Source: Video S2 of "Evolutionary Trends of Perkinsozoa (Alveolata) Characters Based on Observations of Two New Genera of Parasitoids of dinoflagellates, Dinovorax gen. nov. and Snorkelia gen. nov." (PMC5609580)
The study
The authors isolated parasitoids from infected dinoflagellates in Catalan coastal water (NW Mediterranean) and describe their morphology, ultrastructure, life cycle and phylogeny. In perkinsozoans, a feeding stage inside the host (trophont) consumes its content and develops into a sporangium, in which small flagellated cells, the zoospores, form.

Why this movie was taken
It is part of the life-cycle description of Dinovorax pyriformis, which was kept in culture on the dinoflagellate Prorocentrum micans. It shows a sporangium and zoospores; such videos were used to measure sporangia and count zoospores. It is transmitted light, without fluorescent markers, probably on the Leica-Leitz DM-IL inverted microscope with a Sony NEX-3 camera named in the methods. Single panel; the only label is a credit, "Reñé et al. (2017) ICM-CSIC". No clock, scale bar, frame interval or playback speed is given. The host and strain in this clip are not stated, and the other cells and particles in the field are not identified.

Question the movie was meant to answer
What happens to the sporangium and its zoospores over the recording, and how do any moving zoospores swim?

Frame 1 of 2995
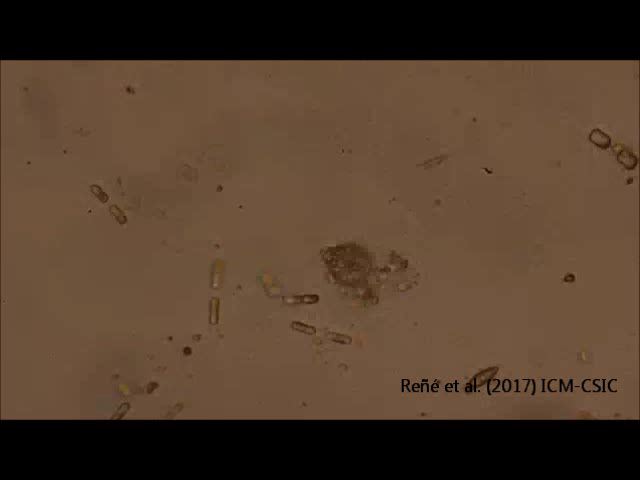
The system is a parasitoid life cycle at its transmission stage. In perkinsozoans such as *Dinovorax pyriformis*, a zoospore enters a dinoflagellate and becomes a trophont that digests the host's content. It then turns into a sporangium, whose cytoplasm divides into many small zoospores. In related species these carry two flagella, do not feed on their way out, and leave through openings or tubes in the sporangium wall to seek new hosts, so one dead dinoflagellate can seed many infections. The movie asks when and how this brood starts moving, whether it escapes, and how the freed cells swim.

At the start, the sporangium is most likely the large, rounded, densely granular body near the middle of the field. Its coarse texture would fit a lumen packed with zoospores, which scatter light, but individual cells and flagella are not resolved, so their maturity cannot be judged. Irregular clumps cling to one side; they could be host remains, debris or already expelled material. No discharge opening and no cloud of free zoospores can be recognised, and a single frame cannot show motility. The paired rod-shaped cells nearby resemble diatoms and are probably bystanders rather than hosts.

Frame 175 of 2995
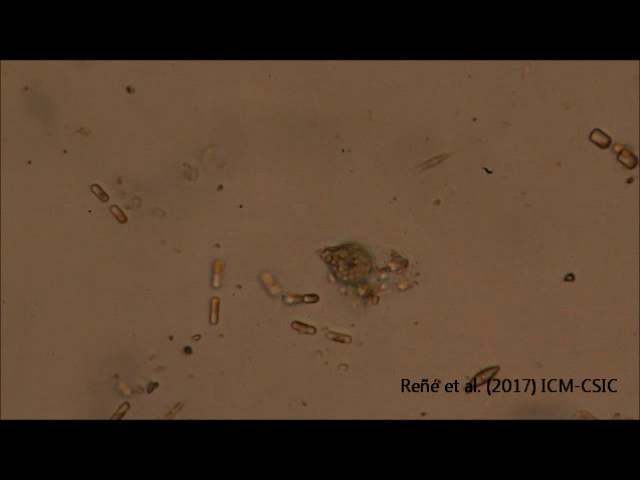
The sporangium is still holding its brood, and its contents now read as many small rounded units rather than a uniform mass, which suggests that the parasitoid's cytoplasm has already divided into zoospores or nearly so. The earlier "rounded" description needs correcting: the body is pear-shaped, tapering to a blunt beak on the side away from the clumps, and its blurred first appearance was a compression effect. The beak is a plausible exit site, but no zoospores stream from it and the body keeps its size and outline.

The pattern of units inside varies between moments. Zoospores jostling under their own flagella could do this, but focus shifts too, so internal motility remains unproven. Outside, a small pale body changes position beside one of the rod-shaped cells, and others come and go elsewhere. A few may be zoospores already free, though other small flagellates or drifting particles would look similar.

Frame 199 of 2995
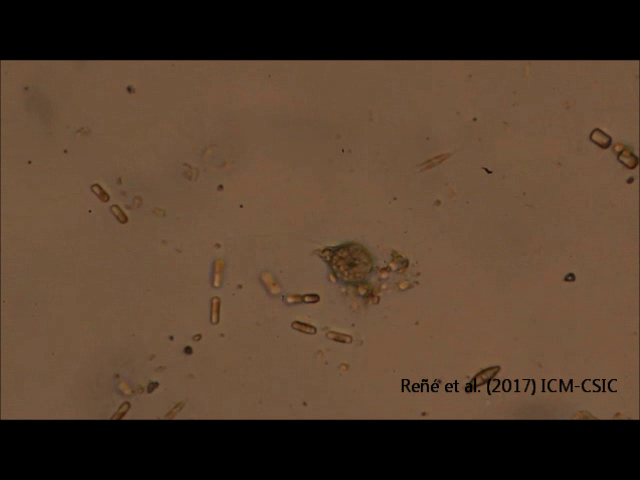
The sporangium still holds its brood, and the visible change is at its beak. A faint, thin wisp now projects from the tip and lengthens slightly through this interval. It might be a zoospore or some material at an opening, or simply the end of a discharge tube; long release tubes are known in *Dinovorax* (PMC8375308). No cell detaches, and the sporangium neither shrinks nor empties, so release is not shown.

Inside, the rounded units keep almost the same arrangement from view to view. What little shifts is no greater than earlier and could come from compression of such fine texture, so stirring of the brood under its own flagella is not demonstrated. Tight packing could keep even motile zoospores from changing places. The clumps outside and the rod-shaped cells alongside stay in place and about equally sharp, so neither drift nor a focus change explains the growing wisp. A local event at the beak is therefore the best reading, and a cell beginning to push its way out is the simplest candidate.

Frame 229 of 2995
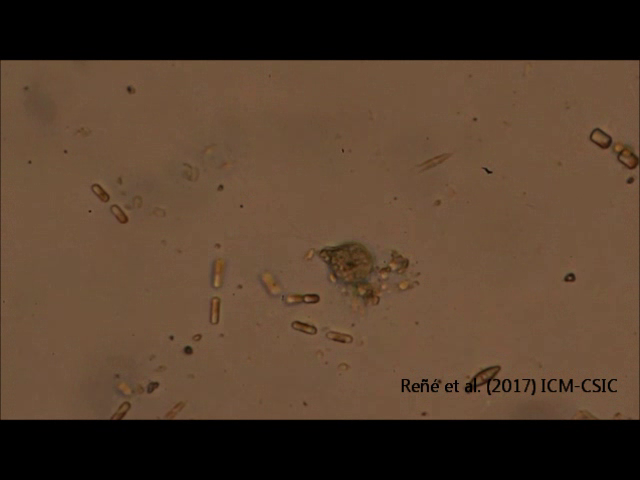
The sporangium has begun to let its brood out: a single small elongated cell, most likely a zoospore, leaves through the beak. The wisp noted earlier lengthens outward from the tip, then separates as a distinct body with clear water between it and the beak, so it was probably the front of this emerging cell rather than a discharge tube. This identifies the beak as an open exit. The passage looks narrow, and a rounded unit still sits at the tip, so zoospores may have to leave one at a time.

Once out, the cell does not dart away. It stays about a body length from the opening and turns from oblique to more upright, while the neighbouring diatom-like cells hold still, which argues against bulk flow. Weak flagellar beating or a lingering tether could explain this, but neither flagella nor a thread is resolved. The sporangium keeps its size and remains packed, so there is no sign of a pressure-driven burst.

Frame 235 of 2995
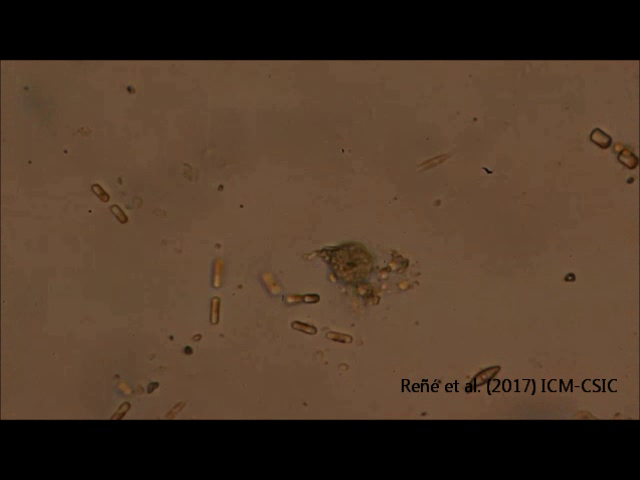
The sporangium is probably starting to release a second zoospore. The elongated cell outside stays about where it was and turns toward the line of the beak, while pale material now extends from the tip and closes the clear gap between them. The rounded unit that sat at the tip has lost its distinct outline, as expected if it is the next cell moving into the exit. The first cell swinging back on a tether could look similar at this moment, but it was separated by clear water a few frames ago, and nothing showed a thread.

The illumination starts to fall here, which softens fine detail at the tip, so the two cells cannot yet be told apart. The sporangium remains full and keeps its size, and the neighbouring diatom-like cells stay still, so the change is local to the exit. Cells following one another through a narrow opening, without a burst, remains the best reading.

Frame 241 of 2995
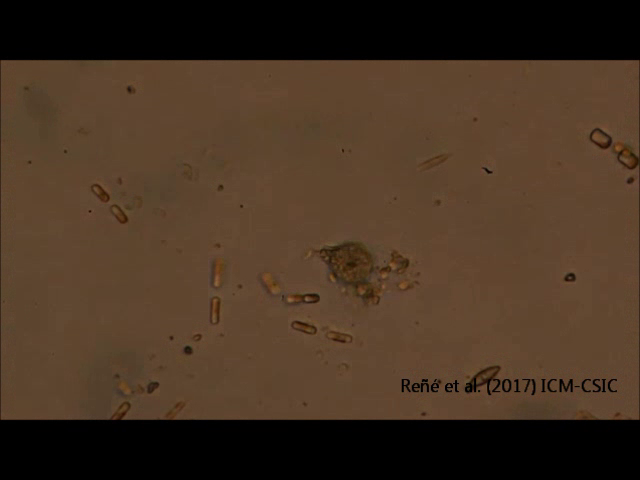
The sporangium still has its exit occupied, with a thin strand now reaching from the beak to the free zoospore outside. The strand is probably the front of a second zoospore, since the first emergence also began as a thin wisp. A trailing flagellum or a thread of sticky residual material is possible, but the first cell had already been separated by clear water, which makes a leash less likely.

The free cell lies at an oblique angle, still about a body length from the tip. It turns slightly without travelling while the neighbouring diatom-like cells hold still, so weak flagellar beating is plausible, though no flagellum is seen. The whole field is dimmer here, so small changes in its angle and in the outline of the tip should not be overread. The sporangium keeps its size and stays packed; if a second cell is leaving, it is passing slowly and singly.

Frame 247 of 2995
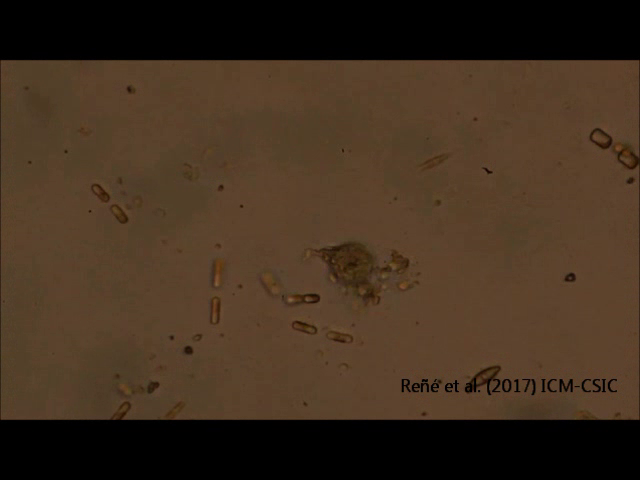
The sporangium's second zoospore is probably coming further out: the thin strand at the beak has become a fuller pale neck that now reaches the near end of the free cell. The first cell stays in place beyond it, standing steeply, so the two overlap in outline and look joined. This growth from the tip outward fits emergence better than a tether, which should not thicken.

The rounded unit at the tip is no longer distinct, as expected if that cell has moved into the exit, although the dim, compressed picture also softens the sporangium's whole texture. The neighbouring diatom-like cells hold still, so flow is not carrying material out.

The sporangium keeps its size, with no visible loss of contents. Faint small bodies near the distant diatom-like pair change appearance without travelling, so they give no evidence of free-swimming zoospores.

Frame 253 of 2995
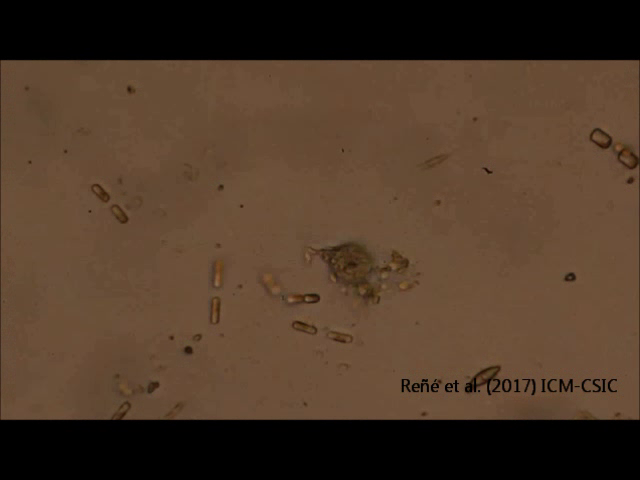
The sporangium is delivering a second zoospore beside the first. The material outside the beak now looks forked: one arm runs outward from the tip and is probably the emerging cell, still attached by a narrow neck, while the paler body hanging from its end is the zoospore already outside. The new arm has grown from a strand to nearly the length of the first cell within about fifteen frames, much as the first emergence progressed.

The illumination is recovering over this interval, which sharpens the fork, but brightening alone would not add an arm of this length. No flagellum is resolved on either cell. The sporangium keeps its size and stays packed with rounded units, so losing a cell or two makes no visible difference to its fill. The neighbouring diatom-like cells stay put, and no zoospore has yet swum away.

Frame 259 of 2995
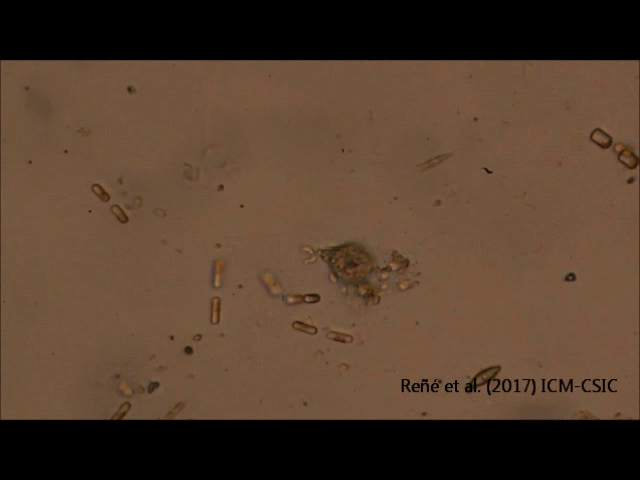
The sporangium has now put two zoospores outside its beak. They resolve as two pale, curved cells whose near ends almost meet at the tip, splayed apart like a fork. The first has stayed there since its exit, and the second has grown out beside it over the last twenty or so frames, so two cells released one after the other is a much better reading than one bent cell or a flap of wall.

Both linger at the mouth without swimming off. They may still be touching the tip or held by residual material, or their flagella may not yet beat strongly; none of these is resolved. The sporangium keeps its size and stays packed with rounded units, as expected when only two of many have left. Near the distant diatom-like pair, faint rings and specks become clearer in place without travelling, so they are probably debris or settled cells rather than swimming zoospores.

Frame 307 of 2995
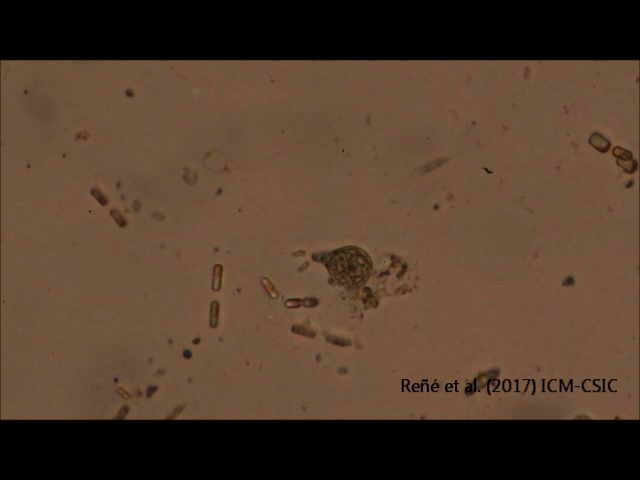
The sporangium has two free zoospores just outside its beak and the next ones already queued inside it. A gradual focus shift shows a smooth, rounded wall enclosing tightly packed, curved or elongated units, which fits a brood already divided into zoospores. The wall narrows into a short neck, where two or three rounded units now lie in file, the foremost forming a blunt tip. These are probably cells waiting in the exit rather than a plug, since two zoospores have already come out there.

The two cells outside drift slightly apart and away from the tip, with clear water between them and the neck. Each turns as it does so, the upper one passing from elongated to ring-like and back, as a bean-shaped cell would when seen end-on. Focus adds to the change of appearance but does not explain their separation. They stay within about a body length of the mouth, so newly freed zoospores turn here without swimming off. The contents show no clear loss.

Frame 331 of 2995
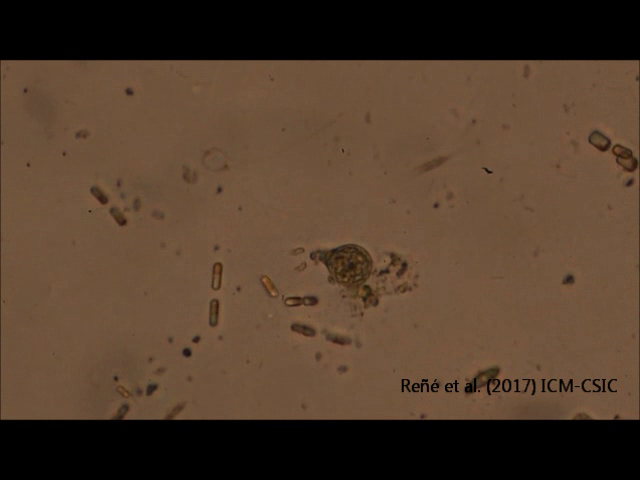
The sporangium pauses between exits: it stays packed with closely fitted, curved units, keeps its size, and no further cell is free. The neck tip reads as a rounded knob, most likely the next zoospore lodged in the exit, and a small pale bulge appears just beneath it, perhaps the start of another emergence. Focus still moves slightly, which weakens any claim that the units are moving inside.

The two zoospores outside show sharp margins around pale centres. The lower one swings from oblique to flatter and back again, and the upper one tilts slightly, but neither travels beyond about a body length. Freed cells thus turn near the mouth before they swim away, whether through weak beating or a lingering attachment.

A separate small body creeps around one cell of the diatom-like pair below the sporangium. It has shifted from one side of that cell to the other over earlier views and is now hard to see, probably lying over or under it. Its slow movement along a surface is unlike that of the zoospores.

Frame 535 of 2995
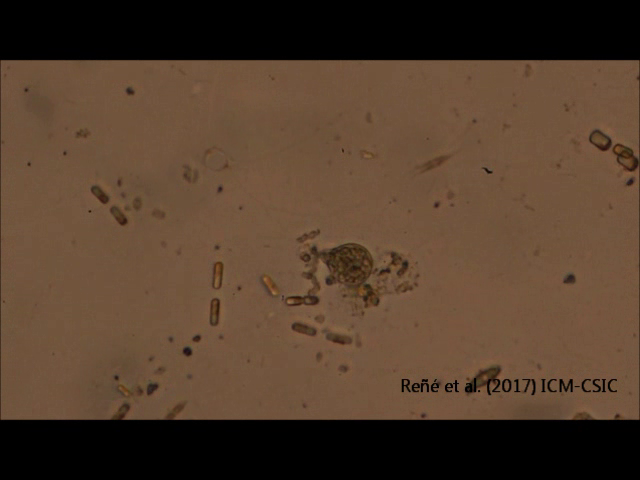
The sporangium is now discharging its brood steadily through its neck. A third zoospore slides out beneath the tip and comes free within about fifteen frames; then the cell forming the knob moves off and others take its place. The free cells build up one by one from two to about ten, close to one every thirty-five frames since the first emergence, in loose strands to both sides of the neck, one reaching the nearby diatom-like pair.

The released cells shift and turn while the diatom-like cells stay still, so they probably move under their own power. They move little, however, and stay at the mouth, perhaps held by residual material or not yet swimming fully. One similar body farther away behaves differently: it appears well beyond the sporangium on the side away from the neck and travels about eight zoospore lengths within forty frames, turning near the sporangium before moving off. It did not come from this neck and may be a zoospore from another host or another small flagellate.

The sporangium stays packed and full-sized, so its wall retains its shape and only a small fraction has left.

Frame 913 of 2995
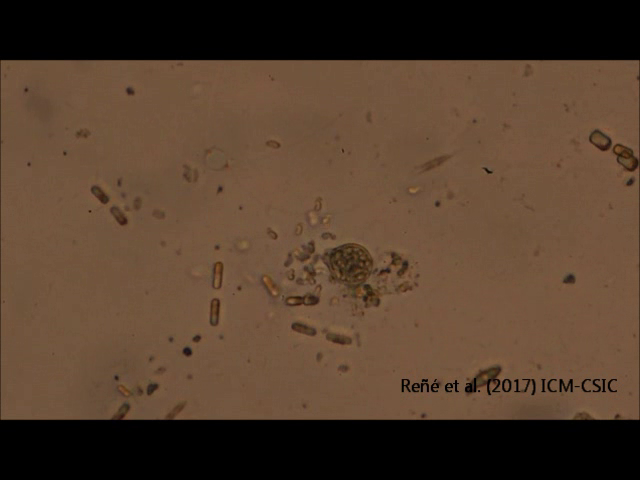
The sporangium keeps releasing its brood steadily, and the first zoospores now disperse. The crowd outside the neck grows from roughly ten bodies to about twice that, and its strands break up into separate, bean-shaped cells. New cells keep coming from the neck, while the clump side gains none.

Single cells can be followed from view to view. They turn over and over, passing from side-on to ring-like end-on views and back; one near the edge of the crowd takes about forty-five frames between end-on views. Their progress is slow, about a third of a body length in five frames, along looping paths, and a few now lie several sporangium widths away. Some blur pale as they leave the focal plane, so they spread in depth too. The diatom-like cells stay put, making flagellar swimming the likely cause, though flagella are not resolved. Most still linger near the mouth; newly freed cells may be held briefly or need time before swimming fully.

Inside, the remaining units now change places more from view to view beneath an unchanged wall. Zoospores freed from tight packing can probably begin to swim within the rigid case, but many remain.

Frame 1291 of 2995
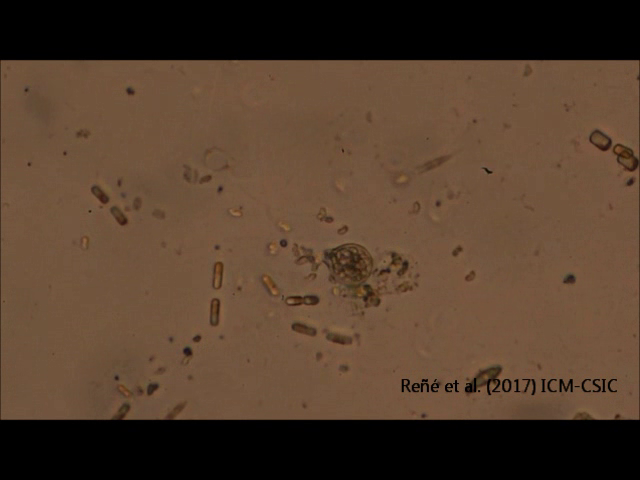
The zoospores now leave the mouth faster than new ones collect there, so the brood shifts from gathering to dispersing. The crowd of roughly twenty outside the neck holds for a while, then thins to about ten. Meanwhile separate bean-shaped cells appear farther out, including on the far side of the sporangium. Some look round, bean-shaped cells seen end-on as they turn, and others blur pale above or below focus. The diatom-like cells hold still, so flagellar swimming remains the best explanation. The cells trace irregular, looping paths and move slightly faster than before, about two fifths of a body length in five frames, though their flagella are unresolved.

The cluster at the neck is rearranged each time, as expected if newly emerged cells pause there briefly and are replaced.

Inside, the zoospores now move vigorously: their pattern changes strongly every few frames while the wall and the clumps do not. By the end the remaining units have drawn away from part of the wall, leaving a clear crescent, while the wall keeps its size. This suggests that the cells swim in the space left by departed siblings and exit gradually from a rigid case rather than being squeezed out by its collapse. Many still remain.

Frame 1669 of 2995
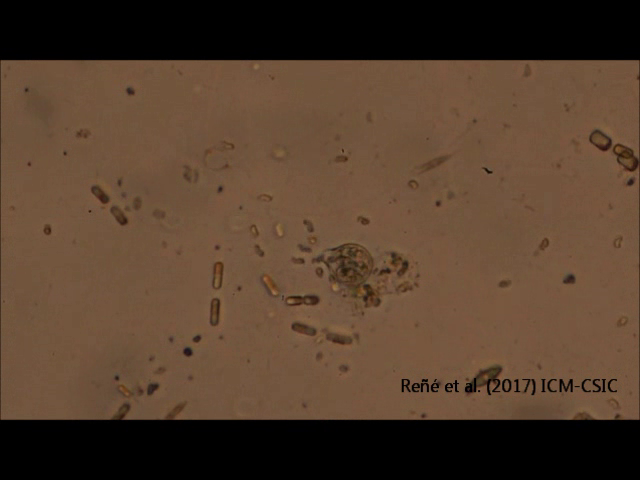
The sporangium is now clearly emptying, and the zoospores still inside have room to move. Clear spaces open between the units and behind the neck, which shows as a funnel with a dark body, probably a zoospore, at its mouth. The units change arrangement in every view, from rounded beads to curved, streaked shapes, while the wall, clumps and diatom-like cells hold still. With focus steady, that is best explained by zoospores swimming inside and reaching the exit by their own movement. The crescent noted at frame 1291 was not a lasting gap, since units fill that side again soon afterwards.

A dark core that sat near the centre of the packed brood now becomes distinct and moves toward the wall on the clump side, as the cells around it leave. It is probably leftover material not divided into zoospores, losing its support as the case empties.

Outside, only a loose group of roughly five to ten zoospores stays near the neck, reshuffled each time, while single cells are scattered across the field. Arrival and departure therefore seem roughly balanced, with a short pause before dispersal. The wall keeps its full size, further evidence against expulsion by collapse. Cells turn between side-on and end-on views and now move about half a body length in five frames, along irregular paths; their flagella remain unresolved.

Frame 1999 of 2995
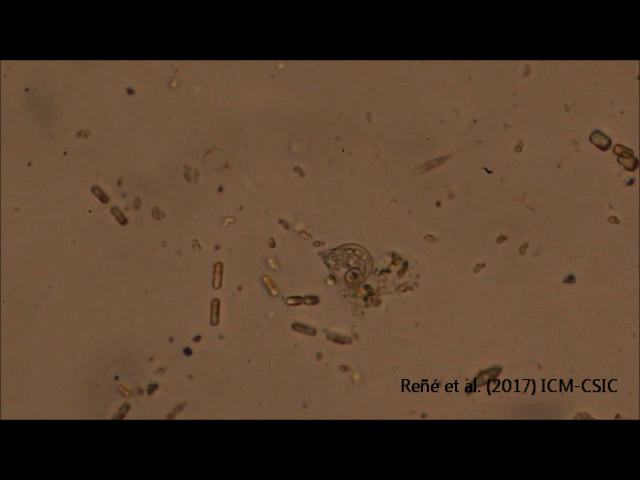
The sporangium is well into discharge, and its zoospores leave in single file. About eight cells can each be seen to lie lengthwise in the neck, slide out between its lips and come free, roughly one every forty frames. The loose group at the neck nevertheless falls to a few cells, so freed zoospores must now clear the mouth more quickly than the earlier crowds did. By the end three bean-shaped zoospores lie in file leading away from the mouth, the nearest just outside it. Others are scattered across the field while the diatom-like cells hold still, which again fits flagellar swimming, with frequent turning and irregular paths; the beat is not resolved.

Inside, the contents look paler and sparser, and the remaining units keep rearranging beneath a wall of unchanged size. The dark core has become a larger, round body that settles against the wall on the side toward the clumps while the others change around it. It is probably a residual body, leftover material not divided into zoospores; in another perkinsozoan, *Maranthos nigrum*, zoospores form around a central body and a residual body stays in the empty sporangium (PMC8375308). A stalled cell or vacuole is also possible.

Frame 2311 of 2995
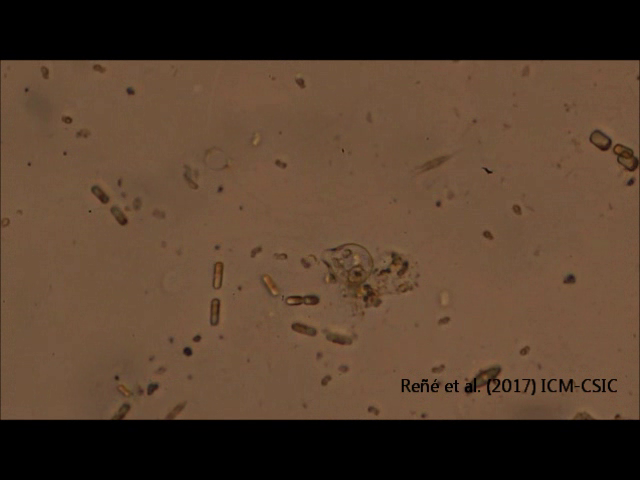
The sporangium has lost most of its brood, and clear fluid fills much of the space inside. By the end roughly six curved or ring-like units remain with the larger round body, and they change place from view to view. That body keeps its position and dark centre while its neighbours go, which strengthens the residual-body reading, though a stalled cell is not excluded.

The neck now shows as a real gap between two dark lips, about one zoospore wide, and cells are seen to pass it one at a time, lying lengthwise and clearing the lips within about ten frames. The supply is intermittent: about six cells leave by frame 2131, none for the next 130 frames, then three in quick succession. During the lull several zoospores gather at the neck, two close together near frame 2216, and then turn back inside. Reaching the neck is thus not enough; probably a cell must also meet the opening in the right orientation, so chance sets the pace. The wall has not shrunk, so zoospores most likely swim out rather than being squeezed.

Free zoospores appear in new places on all sides, turning between bean-shaped and ring-like views while the diatom-like cells stay put. They move more briskly than the early crowd, but flagellar strokes remain unresolved.

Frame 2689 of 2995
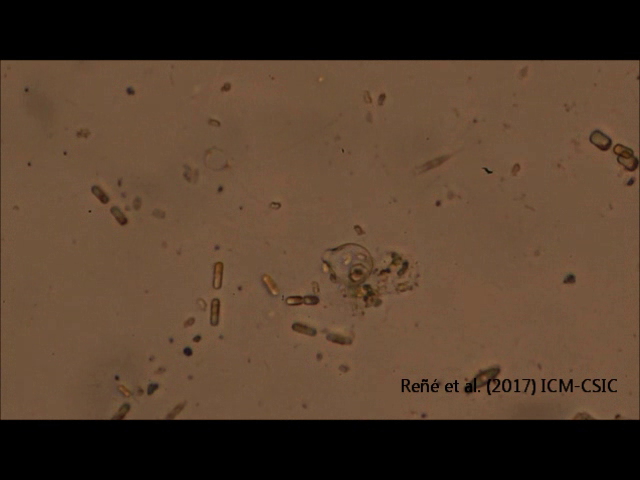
The sporangium is almost empty, and discharge slows to its last stragglers. About six or seven zoospores are inside at first; four leave singly, near frames 2376, 2461, 2531 and 2631, and about three remain. Each is seen to enter the neck, lie lengthwise between the lips and come free some fifteen to twenty frames later, with intervals of seventy to a hundred frames between exits. Release was about twice as frequent when the lumen held more cells. This supports the idea that the cells wander until they meet the opening.

The round body stays put, now exposed as a dark core within concentric outlines, so a residual body remains the best reading. The wall still keeps its size. A pale body on the outside of the wall below the neck creeps slowly along it toward the lower lip. It is probably the small crawling cell seen earlier on the diatom-like pair, which then moved across to the sporangium, rather than an emerging zoospore.

Outside, no crowd re-forms at the mouth, and released cells move off at once, about two thirds of a body length in five frames, changing orientation every few frames. One moves over the outside of the sporangium from the neck side to the far side and keeps turning there. Others disperse singly; flagella remain unresolved.

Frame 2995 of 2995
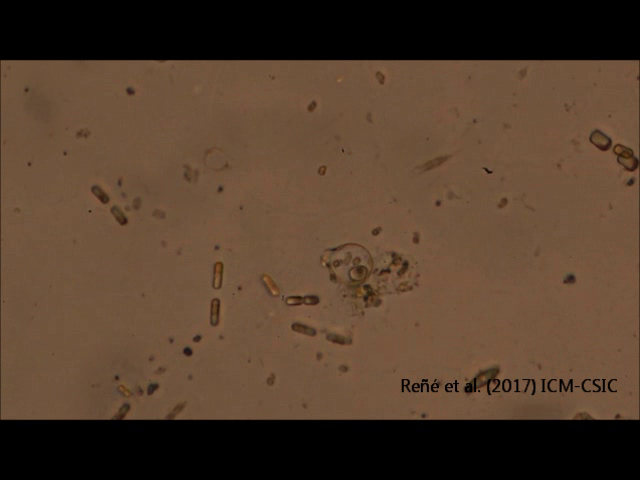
The sporangium ends the movie nearly empty but not fully discharged: about three zoospores still move inside, and none leaves after frame 2689. They swim throughout the clear lumen, alternating between pale, curved shapes and dark-rimmed rings as they turn and change depth. At least four times, near frames 2820, 2855, 2926 and 2946, one enters the neck and turns back into the lumen. The lumen's lone survivors thus find the neck but do not always pass it, which fits a chance search in which orientation at the opening matters; weak cells or the crawling body now at the lower lip could also hinder them. The round body stays near its place, shifting slightly at the end, still best read as residual material, and the wall keeps its size.

Outside, most zoospores are scattered and solitary, bean-shaped side-on and ring-like end-on, and in new places each time while the diatom-like cells hold still. One, probably the same cell throughout, stays within a few body lengths of the far side of the wall, turning and looping without leaving. The movie thus supports gradual, single-file release through the neck followed by independent dispersal, probably by flagellar swimming along irregular, turning paths. Flagellar beat is not resolved, and no new infection is seen.

